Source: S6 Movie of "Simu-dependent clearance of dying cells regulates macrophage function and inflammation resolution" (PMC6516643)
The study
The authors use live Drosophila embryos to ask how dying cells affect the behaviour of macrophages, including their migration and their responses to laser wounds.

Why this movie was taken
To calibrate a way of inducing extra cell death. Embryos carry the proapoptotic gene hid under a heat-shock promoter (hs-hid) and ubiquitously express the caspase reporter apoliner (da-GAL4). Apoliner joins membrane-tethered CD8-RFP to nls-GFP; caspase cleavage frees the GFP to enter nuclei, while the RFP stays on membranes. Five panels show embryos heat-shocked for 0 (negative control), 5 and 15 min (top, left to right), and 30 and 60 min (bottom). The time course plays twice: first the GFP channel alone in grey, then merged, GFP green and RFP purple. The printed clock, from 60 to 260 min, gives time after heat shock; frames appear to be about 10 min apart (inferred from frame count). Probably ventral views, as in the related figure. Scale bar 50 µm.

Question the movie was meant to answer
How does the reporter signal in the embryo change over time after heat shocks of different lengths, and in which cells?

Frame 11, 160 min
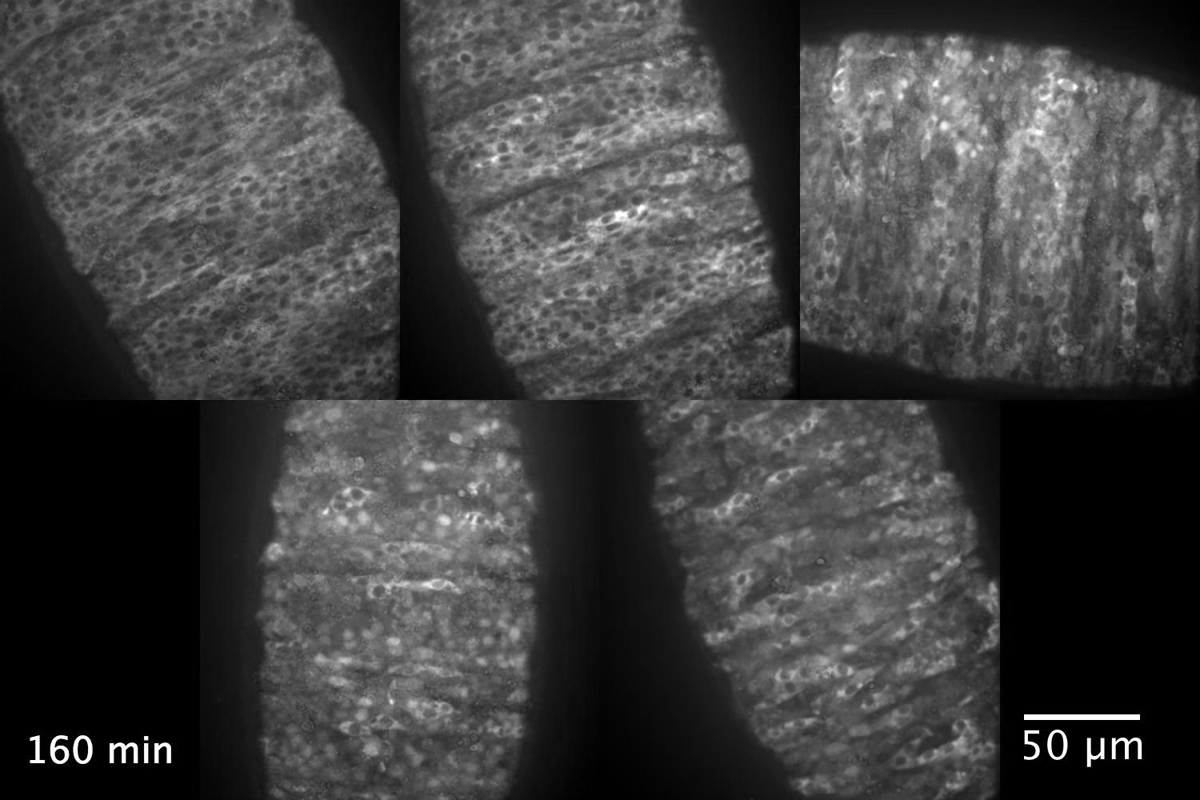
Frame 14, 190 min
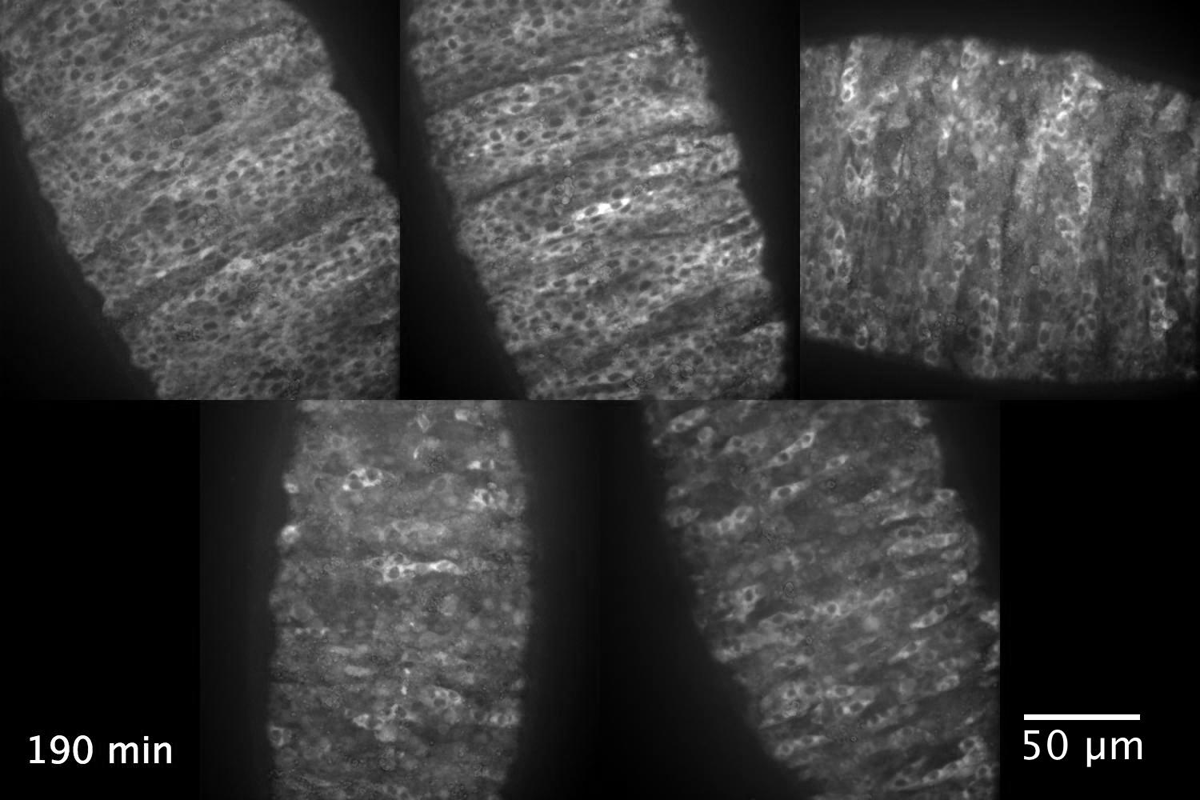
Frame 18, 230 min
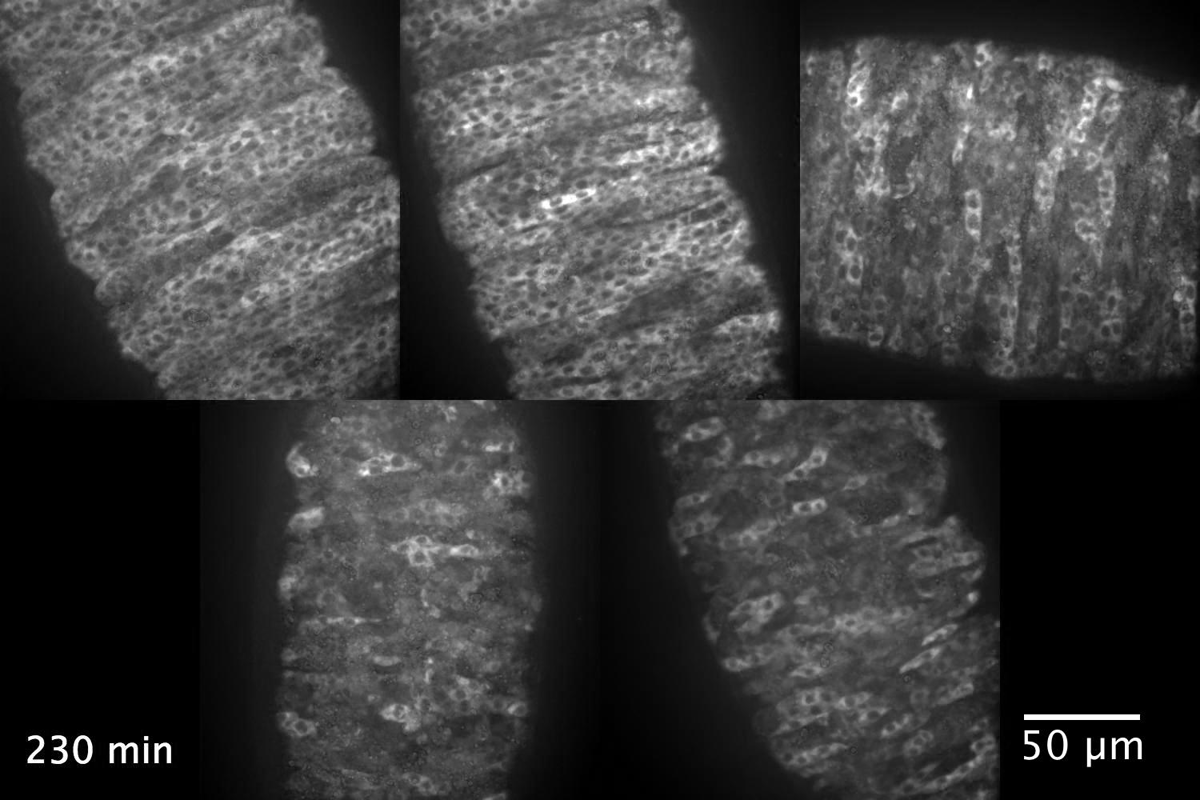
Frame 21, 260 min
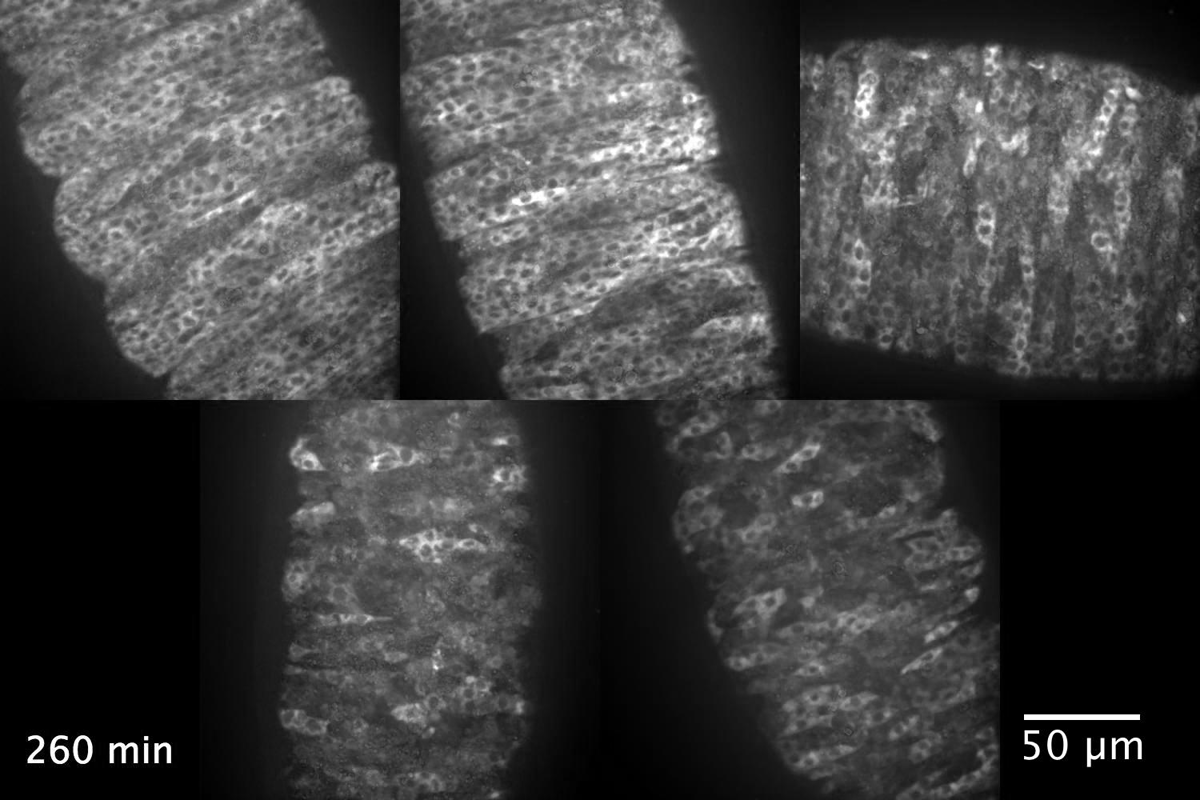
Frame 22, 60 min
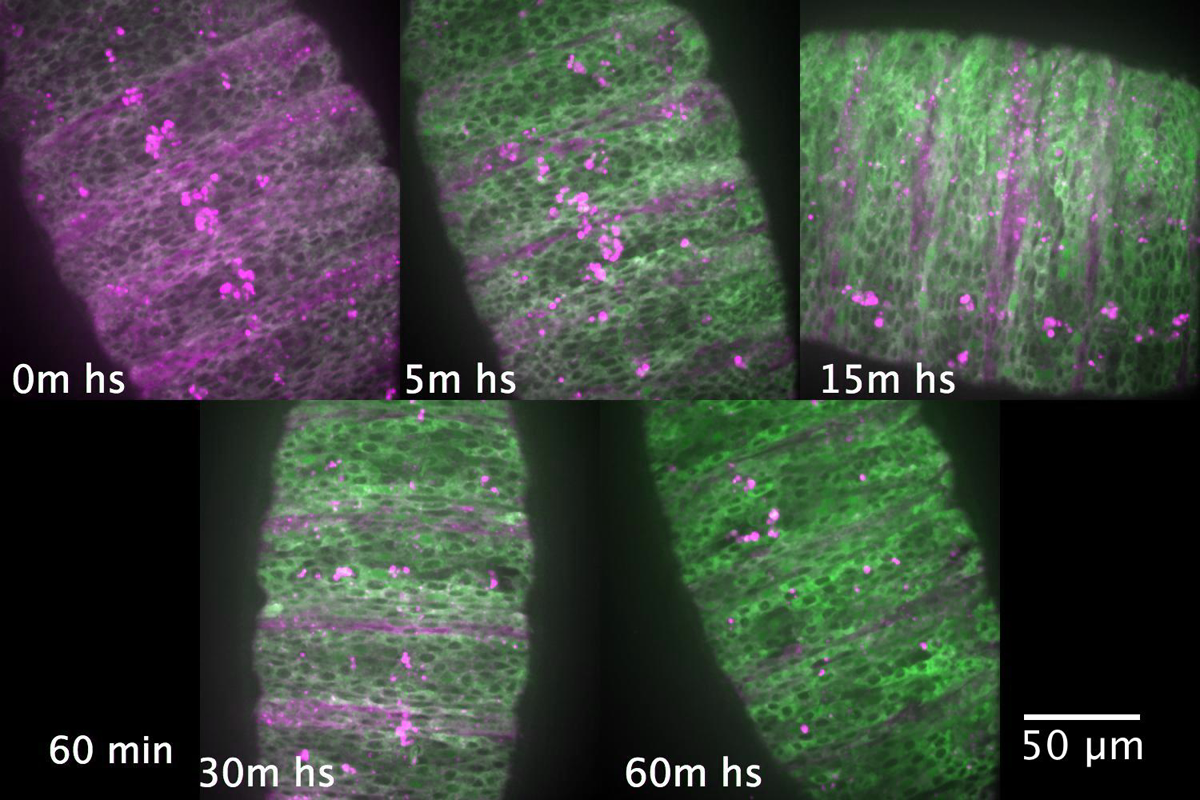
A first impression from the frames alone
Cells that withhold nuclear GFP occur as contiguous groups rather than as isolated cells. Seen: from about 160 min, cells with intact-looking sensor persist to 260 min as groups of adjacent cells amid a caspase-positive haze, and the same groups are recognisable between frames. Established: EGFR/Ras signalling can inactivate Hid protein (PMC2773777), and ERK activity is patterned near segment boundaries in normal embryos (PMC6231689). Inference: independent variation in Hid or DIAP1 would scatter single survivors, so grouping suggests local survival signalling, shared lineage, or protection triggered by dying neighbours. Cell elongation along the grooves could produce part of the row-like appearance.

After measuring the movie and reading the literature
Intact-looking skin cells often sit together
When a death gene is switched on throughout a fly embryo, most of the few skin cells that still look intact hours later (23 of 35 and 55 of 66 in two embryos) lie beside another such cell, more often than chance predicts, but the movie cannot show whether they began together or came together as neighbours died.

The test that matters most, whether the intact cells were neighbours before the deaths began, did not succeed. Following every early nucleus forward brought only 9 of 35 and 16 of 66 onto the later intact cells, and those were not clustered at the start. They also lack the later clustering, so the test is underpowered, but nothing firm supports an early origin.

What is seen is narrower. After a pulse of hid, most epidermal cells in the 30 and 60 min embryos lose their dark nuclei. By 250 min I could hand-mark 35 and 66 intact-looking cells, and 23 and 55 of them adjoin another, against 38% and 56% expected from random draws (p=0.004 and 0.0005). Twelve and eleven stand alone. The excess is in pairs to quartets and short groove-parallel rows; the largest group is no bigger than chance. Under a null following regional density it is weak at 30 min (p=0.03) and clearer at 60 min (p=0.001), though some measures there lose significance. Dropping 30% of marks keeps p below 0.05 in 56% and 76% of draws; dim and bright halves each cluster. One unblinded observer scored one embryo per dose.

Bright rims alone mislead: the same rule clusters in the unshocked embryo, where no mass death occurs. The 15 min embryo shows similar groups by eye but was scored only this way, so I claim nothing for it.

Two explanations are close. Adjacent cells may share ancestry or row identity and so respond alike to Hid: some groups keep dark nuclei in place from early frames, and backward tracking at 30 min found early proximity, though that method drags neighbours together, and at 60 min it found none. Or intact cells spread and meet as dying ones shrink: bright cells draw closer, and some groups grow from one visible cell. EGFR patterning is possible because pERK peaks near segment boundaries in this tissue, but no marker tests it. Renewed reporter synthesis also remains open. Protection by dying neighbours is not excluded, but nothing here favours it.

The paper shows such groups in S3 Fig at 3 h without comment and quantifies only caspase-positive nuclei. No other movie lists the reporter. The nearest study, in pupal notum, already reports spatially clustered death after a caspase pulse. What remains is a modest count in another tissue, cause untested. Lineage clones, Hid stains and segment markers across several embryos would decide.

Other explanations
1) Regrouping or spreading as dying cells shrink and leave (about 30%). FOR: automatically chosen bright cells draw closer from frames 8-11 to 20 (30 min about 15-18 to 14 px; 60 min 17-18 to 14 px, though only 35% of the 60 min tracks close); some groups start as one visible cell and become two or three; no start-of-movie clustering by forward tracking (underpowered). AGAINST: some groups are present from early frames.
2) Reporter or detection effect (about 18%). FOR: bright-rim scoring clusters without death; hand marking may favour conspicuous groups. Newly made reporter could restore dark nuclei: some 15 min groups had none clear at frames 5-11, and backtracked nucleus/ring ratios rose mid-movie (0.92-0.98, back to 0.77 at 30 min), though tracking slop can do this. From memory, unchecked: Apoliner's linker carries a DIAP1 fragment that might buffer high expressers. AGAINST: later-bright cells were at the 62nd-63rd GFP percentile at frame 1, like unshocked controls (61st); the dim half also clusters.
3) Patterned EGFR/ERK protection (about 12%). FOR: groove-parallel pairs and axial unevenness; pERK peaks near segment boundaries (PMC6231689). AGAINST: no clean segmental stripe; cells elongated along grooves could give the alignment; no landmark or pERK stain.
4) Protection by dying neighbours (about 5%). Known elsewhere (PMC3967929, PMC13687027); it predicts intact cells beside dead ones and does not by itself predict mutual contact. Not excluded.

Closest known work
Nearest: PMC13687027 (opened in passages): pupal notum; spatially varied caspase thresholds and spatially autocorrelated death after a caspase pulse, reduced by hid RNAi, with ERK protection near extruding cells. Same: a widespread death stimulus gives a spatially clustered outcome. Differs: tissue, trigger, and it maps deaths. Left as new: only the count that intact-looking cells in hs-hid embryonic epidermis adjoin each other above chance (23/35, 55/66).
PMC6231689 (opened in passages): embryonic epidermis; pERK peaks at segment boundaries, natural deaths avoid them; endogenous hid, not forced.
PMC10108703 (opened in passages): EGFR protects embryo epithelia, ERK raised in grooves, uses apoliner; no forced Hid.
PMC3967929 (opened in passages): dying cells protect others via Tie/bantam, wing disc.
PMC5008734 (opened in passages): resistant Wg/STAT domain, wing disc.
PMC2773777 (abstract only): Ras antagonises Hid, eye.
None found reporting grouped intact cells in hs-hid embryos.

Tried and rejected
Automatic bright-ring scoring (p=0.0005 in all three embryos): not relied on, since the rule clusters in the unshocked embryo. Backward-tracked early proximity at 30 min: downgraded after forward tracking failed to reproduce it. Clustering of caspase-positive nuclei, frames 5-9: none at 30 min; at 60 min p=0.22, 0.04, 0.02 at frames 5, 7, 9. High prior GFP as cause: not above control. Reversal of nuclear GFP: ratios hint at it, many strips show dark nuclei throughout, so not claimed. One tracking run returned no output and was replaced.

